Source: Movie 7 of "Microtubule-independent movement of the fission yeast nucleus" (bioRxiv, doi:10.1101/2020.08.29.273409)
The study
The authors film living, growing interphase cells of the rod-shaped yeast Schizosaccharomyces pombe, and use drugs and mutants to ask what contributes to the position and movement of the nucleus.

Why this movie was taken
It tests the scsΔ double mutant (scs2Δ scs22Δ), which lacks two ER proteins (VAPs) needed for contacts between endoplasmic reticulum and plasma membrane. Left column: +DMSO (solvent control). Right column: +MBC, a drug that depolymerises microtubules, added 15 min before imaging. Two examples per condition, chosen as cells growing at one tip. The single marker, CRIB-3mCitrine, appears dark on a light background; it binds active Cdc42 and labels growing cell tips, the septum during division, and the nucleus (nuclear signal is an artefact, used to track position). Spinning-disc confocal, maximum projections of 11 planes 0.6 µm apart, 25°C. Frames are 5 min apart; the longest sequence lasts 245 min and panels differ in length. Frames were registered and may have been rotated. No scale bar or clock is visible in the frames supplied.

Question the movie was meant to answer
In cells lacking Scs2 and Scs22, what does the nucleus do over time relative to the cell tips, with DMSO and with MBC?

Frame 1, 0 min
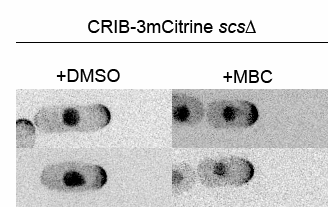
In each of these four fission yeast cells the nucleus has to keep its place while the cell elongates from one end. Cdc42, active at a tip, directs secretion and wall building there, so one-ended growth steadily shifts the cell's midpoint toward that tip and a centred nucleus must travel with it. In wild-type cells, microtubule bundles attached to the nuclear envelope push against the cell ends and centre the nucleus (PMC6829894), which matters because its position helps set the division plane. Microtubules are not the only means, however: in the study's wild-type movie, nuclei in MBC still advance behind the growing tip. The envelope is also continuous with the ER, which Scs2 and Scs22 normally tether to the plasma membrane. These cells lack both tethers, so MBC asks whether that microtubule-independent following survives without them.

All four cells are polarised in interphase: CRIB forms a crescent at a single tip, with no septum band. The DMSO nuclei sit close to mid-cell, the lower one slightly drawn out toward the growing tip. The MBC nuclei already lie nearer the non-growing end, by about a third of a nuclear diameter in the upper cell and nearly half in the lower. With 15 min of drug already elapsed, this could be an early lag or simply where they started; one frame cannot say. The MBC cells are also shorter, probably earlier in their cycle.

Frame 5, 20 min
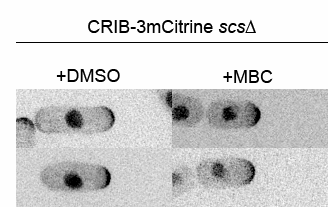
With microtubules present, the nucleus is mobile. In the upper DMSO cell it advances toward the growing tip over the 20 min, by nearly as much as the tip itself extends, so it stays near mid-cell. The lower DMSO nucleus instead shifts back and forth along the axis, first away from the growing tip and then forward again, and ends with little net gain, off-axis against one side of the cell. It also loses the drawn-out shape it had at the start. Uneven, transient pushing by microtubules on the nuclear envelope would explain this, though microtubules are not labelled here.

With MBC, both nuclei stay almost where they were relative to the non-growing end. The upper MBC cell has nevertheless extended about as much as the upper DMSO cell, so its nucleus is already failing to make a comparable advance; the lower one has grown least. The midpoint has shifted by only about a tenth of a nuclear diameter in either MBC cell, so this is an early hint rather than proof that the nuclei are uncoupled from growth. CRIB stays at the same single tip in every cell, so one-ended growth continues in both conditions.

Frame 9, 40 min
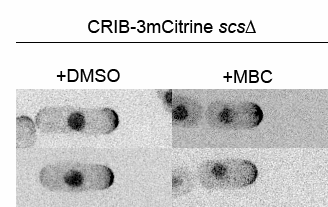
Without microtubules, the nucleus now fails to follow the growing tip. In both MBC cells the CRIB-marked tip advances while the nucleus gains nothing, so the distance to that tip widens, faster in the upper cell largely because its tip extends more. Each nucleus ends about a tenth of a diameter closer to the non-growing end than it began, the upper slipping mainly between 25 and 40 min. A real backward displacement is possible, but a shift this small is near the accuracy with which the nucleus and the old end can be located, so simple lagging is enough to explain it. In wild-type cells of the same study MBC does not stop the nucleus from advancing, so the failure here points to a need for Scs2 and Scs22.

With microtubules, the upper nucleus advances about half as far as the tip, roughly what staying at mid-cell requires. The lower nucleus slips back at 30 min, then gains a little ground and changes shape, ending drawn to a point toward the non-growing end, consistent with forces on its envelope. Microtubules therefore seem able to support centring without these ER tethers.

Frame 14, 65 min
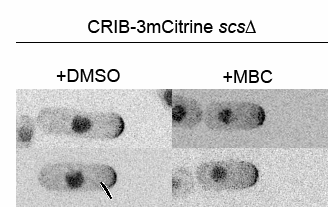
Microtubules are still letting the nucleus keep pace with one-ended growth, but by lag and recovery. The upper DMSO nucleus hangs back while its tip extends, falling up to about a quarter of its diameter behind centre by 55 min, then steps forward by 60 and 65 min and finishes almost exactly at mid-cell. CRIB appears briefly at the opposite end at 55 min but is not retained, so growth does not switch ends; Cdc42 is known to fluctuate between tips in fission yeast (PMC7464287). In the lower DMSO cell the tip CRIB itself fades from about 50 to 60 min and then begins to recover while the tip keeps extending, so a dip in active Cdc42 does not need microtubule loss. Its nucleus tilts and elongates at 50 min, then rounds up as it steps forward and slips partly back, staying slightly behind centre.

In MBC both nuclei stay behind while the tip advances, so they lie further off-centre. The upper MBC cell extends about as much as the DMSO cells and the lower one only somewhat less, so slow growth does not explain this. Neither nucleus moves further back relative to its non-growing end, which fits simple failure to follow. Nuclei in wild-type cells given MBC do follow, so losing the tethers is the likely reason.

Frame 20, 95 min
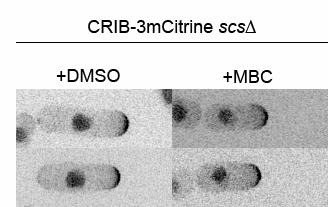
Microtubules are working here as a noisy centring system: the DMSO nuclei are knocked off position and brought back. The upper nucleus lags further behind its tip from 70 to 80 min, then recovers in a single jump by 85 min. The lower nucleus moves forward, falls back as it becomes elongated and pointed at 80 min, then rounds up and returns. Uneven pushing on the envelope fits this. Neither gains much net ground while its tip extends, so the upper nucleus is now slightly behind mid-cell, less exact than at 65 min, and the lower one remains a little behind too.

The MBC nuclei make no such jumps while their tips keep extending, if somewhat less than in DMSO. The upper one stays put and becomes about a tenth of a diameter further off-centre. The lower one creeps forward by a similar amount, just enough to hold its offset without reducing it. Both remain roughly three-quarters of a diameter behind centre, well beyond the DMSO offset. Loss of the large excursions suggests microtubules drive them. Loss of following is a different matter, because wild-type nuclei keep following in MBC; here it takes missing tethers as well as missing microtubules. CRIB remains at one tip without a septum, so all four cells are still in one-ended interphase growth.

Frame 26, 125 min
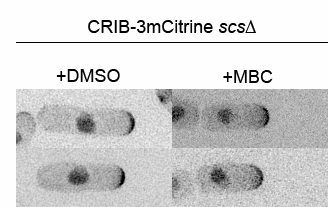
With microtubules present, the nucleus corrects its position in both DMSO cells. The upper nucleus advances in small steps by most of the distance the tip extends and is back close to mid-cell, reversing the slight lag seen at 95 min. The lower nucleus jumps forward by 100 min, slides gradually back until 120 min, then steps forward again, ending still slightly behind centre. Its outline changes from rounded to elongated along the way, consistent with fluctuating forces on the envelope, and these excursions do not accumulate into a large offset.

In MBC the nuclei make no net advance, although their tips extend by about half the DMSO amount or less. The upper one stays almost fixed. The lower one edges forward until about 105-110 min and then slips back by roughly 0.15 of a diameter by 120 min, so small movements persist without microtubules but are not directed to the centre. Both end nearly nine-tenths of a diameter behind mid-cell, and nothing corrects that. CRIB at the lower MBC tip turns paler and patchier at 105 and again around 115-120 min, with a partial return between. The DMSO tip showed a dip of similar size earlier, so this is probably ordinary fluctuation of Cdc42 activity rather than an effect of the drug.

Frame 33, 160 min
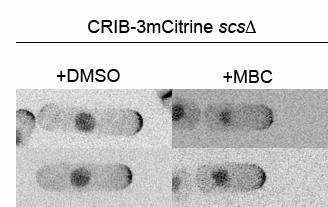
Even with microtubules present, nuclear centring is imperfect over this interval. The upper DMSO nucleus, close to mid-cell at 125 min, roughly holds its place while its tip keeps extending, so the midpoint moves ahead and the nucleus ends about a quarter to a third of its diameter behind. It made up similar lags earlier, so this may be another slow phase of correction. The lower DMSO nucleus slips back and is drawn to a point toward the non-growing end at 135 min, rounds up by 140 min, then steps forward by 155 min. That sequence again suggests transient force on the envelope. Averaged over its excursions it advances about as far as the midpoint does, so its small lag is neither corrected nor enlarged.

The MBC nuclei remain much further off-centre in shorter cells and show no comparable excursions. Their tips extend only about half as far as in DMSO, or less, so the offset changes little, but neither is it corrected. CRIB is back as a clear crescent at the lower MBC tip by 130-135 min, so its pale, patchy phase was temporary rather than lasting loss of Cdc42 activity; the upper MBC tip is now the patchier one.

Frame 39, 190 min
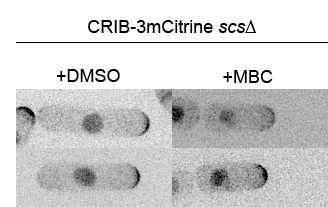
Microtubules again appear to bring a lagging nucleus back to centre. The upper DMSO nucleus, about a quarter of its diameter behind at 160 min, advances about as far as its tip extends, roughly twice what holding position would require, and ends almost exactly at mid-cell. It moves in steps: forward by 175 min, back at 180 min, then forward again. This supports the earlier suggestion that its lag was temporary. The lower nucleus advances mostly by 170 min and fluctuates afterwards, becoming elongated again by 190 min. It matches the midpoint's shift but keeps its small lag, so correction is incomplete in that cell.

The MBC nuclei barely move and remain far behind centre. Their tips extend only about a quarter as far as in DMSO, so there is little new growth to follow; the informative result is that their existing offset still goes uncorrected. CRIB persists at the lower MBC tip, concentrated toward one side by 190 min, but is faint at the upper, perhaps reflecting weaker Cdc42 polarity or bleaching.

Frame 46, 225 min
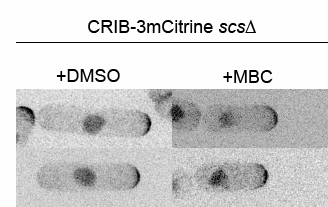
Without microtubules, the upper MBC nucleus still fails to follow growth. Its tip extends slowly through to 225 min while the nucleus only jitters in place, leaving it nearly a nuclear diameter behind mid-cell. This is the only cell that informs the whole interval: the lower DMSO cell is unchanged from 190 min, and the upper DMSO and lower MBC cells stop changing by about 200 min, so those sequences have evidently ended and their stillness is not arrest.

CRIB rebuilds a clear crescent at the upper MBC tip, so its faintness at 190 min more likely reflected fluctuating Cdc42 activity than bleaching. Polarity and growth can therefore continue without pulling the nucleus forward.

Before its sequence ends, the upper DMSO nucleus takes a small step forward as the tip extends and stays essentially centred. The lower MBC nucleus becomes somewhat triangular without advancing, perhaps from microtubule-independent envelope deformation, although its noisy outline makes this uncertain.

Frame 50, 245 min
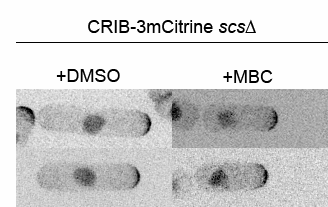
Without microtubules, the upper MBC nucleus stays uncorrected to the end of its sequence. It only jitters by a small fraction of its diameter and remains about a nuclear diameter behind mid-cell. The tip still creeps forward at roughly the slow pace of the preceding half hour, but over 20 min that adds little length, so this tests re-centring more than following, and no re-centring occurs. CRIB stays at the same tip and is stronger than at 190-200 min, though it redistributes, becoming patchy and then weighted toward one side by 245 min. Active Cdc42 is therefore still polarised and growth, though slow, continues. No septum forms. The other three cells are held final frames and add nothing new.

Across the movie, scsΔ nuclei with microtubules fluctuate but broadly track the moving midpoint, whereas with MBC they stay near their original place and end up off-centre. In the study's wild-type movie, two nuclei in MBC advance by about two-fifths of the distance their tips grow; here the gain is under a tenth. Microtubules therefore appear sufficient for approximate centring without these ER tethers, while following without microtubules appears to need Scs2 and Scs22. Two cells per condition is few.

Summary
Cdc42 keeps growth at one tip in each fission yeast cell, so the cell's midpoint moves toward that tip at about half its speed. A centred nucleus must follow. With microtubules (DMSO), the nucleus does so unevenly: it lags, slips back, changes shape and recovers. The upper nucleus falls behind at about 55, 80 and 160 min but is back near mid-cell at 65, 125 and 190 min; the lower one tracks growth with a small residual lag. Intermittent pushing on the nuclear envelope, known from other fission yeast work (PMC6829894), explains this well, although microtubules are not labelled here.

With MBC, nuclei begin a third to nearly half of a diameter behind centre and show almost no net movement relative to the non-growing end. Their tips extend about half to two-thirds as far as in DMSO, yet the offset reaches about one nuclear diameter, by about 140-160 min in the upper cell and 190-200 min in the lower. It is never corrected. No septum forms. After about 200 min only the upper MBC cell is still informative.

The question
In scsΔ cells with DMSO, the nucleus fluctuates but follows the moving midpoint, gaining distance from both tips. With MBC it keeps roughly its original distance from the non-growing tip, while its distance from the growing tip increases. Comparing 0, 125 and 190 min shows this in all four cells, and 245 min extends it for the upper MBC cell.

The control that gives this meaning is the study's wild-type movie. There, nuclei in MBC do move with growth, gaining about two-fifths of the distance the tip extends and staying within about 0.4 of a diameter of centre. Here the gain is under a tenth, including over stretches when the upper MBC tip extends as much as a DMSO tip, so slow growth is not the whole explanation. Microtubules alone can therefore keep an scsΔ nucleus near centre, but the microtubule-independent following seen in wild type appears to need Scs2 and Scs22. The movie does not show how they act, and there are only two cells per condition.

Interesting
1. The lower DMSO nucleus becomes pointed or elongated, then rounds up, often around a step along the axis. This could mean that microtubule forces deform a compliant envelope. I am moderately sure of the shape changes, less of the cause. Imaging labelled tubulin and nuclear envelope together, in scsΔ and tethered cells, would test it.

2. The MBC nuclei here resemble those in the study's movie of cells lacking the formin For3, which nucleates actin cables: in the more clearly measured of its two MBC cells, the nucleus also falls about three-quarters of a diameter behind centre. In the movie of cells lacking both type V myosins, nuclei in MBC still advance. Perhaps flow of actin cables acts on ER that VAPs hold to the cortex, moving the nucleus through its continuity with the ER. The resemblance is fairly clear but the mechanism is a guess. Imaging cables, cortical ER and nucleus together in scsΔ with MBC, and restoring ER-plasma membrane contact with an artificial tether, would test it.

3. CRIB at growing tips fades or turns patchy and then recovers: at the lower MBC tip around 105-120 min, at the lower DMSO tip around 50-60 min, and at the upper MBC tip slowly until about 200 min, before a clear return. The dip in DMSO means fluctuation does not require MBC, and in other work microtubules are normally not needed to maintain polarity (PMC6080602). The longest fade is in one MBC cell and partly overlaps bleaching, so any drug effect is weakly supported. Size-matched cells with faster CRIB imaging and drug washout would test it.

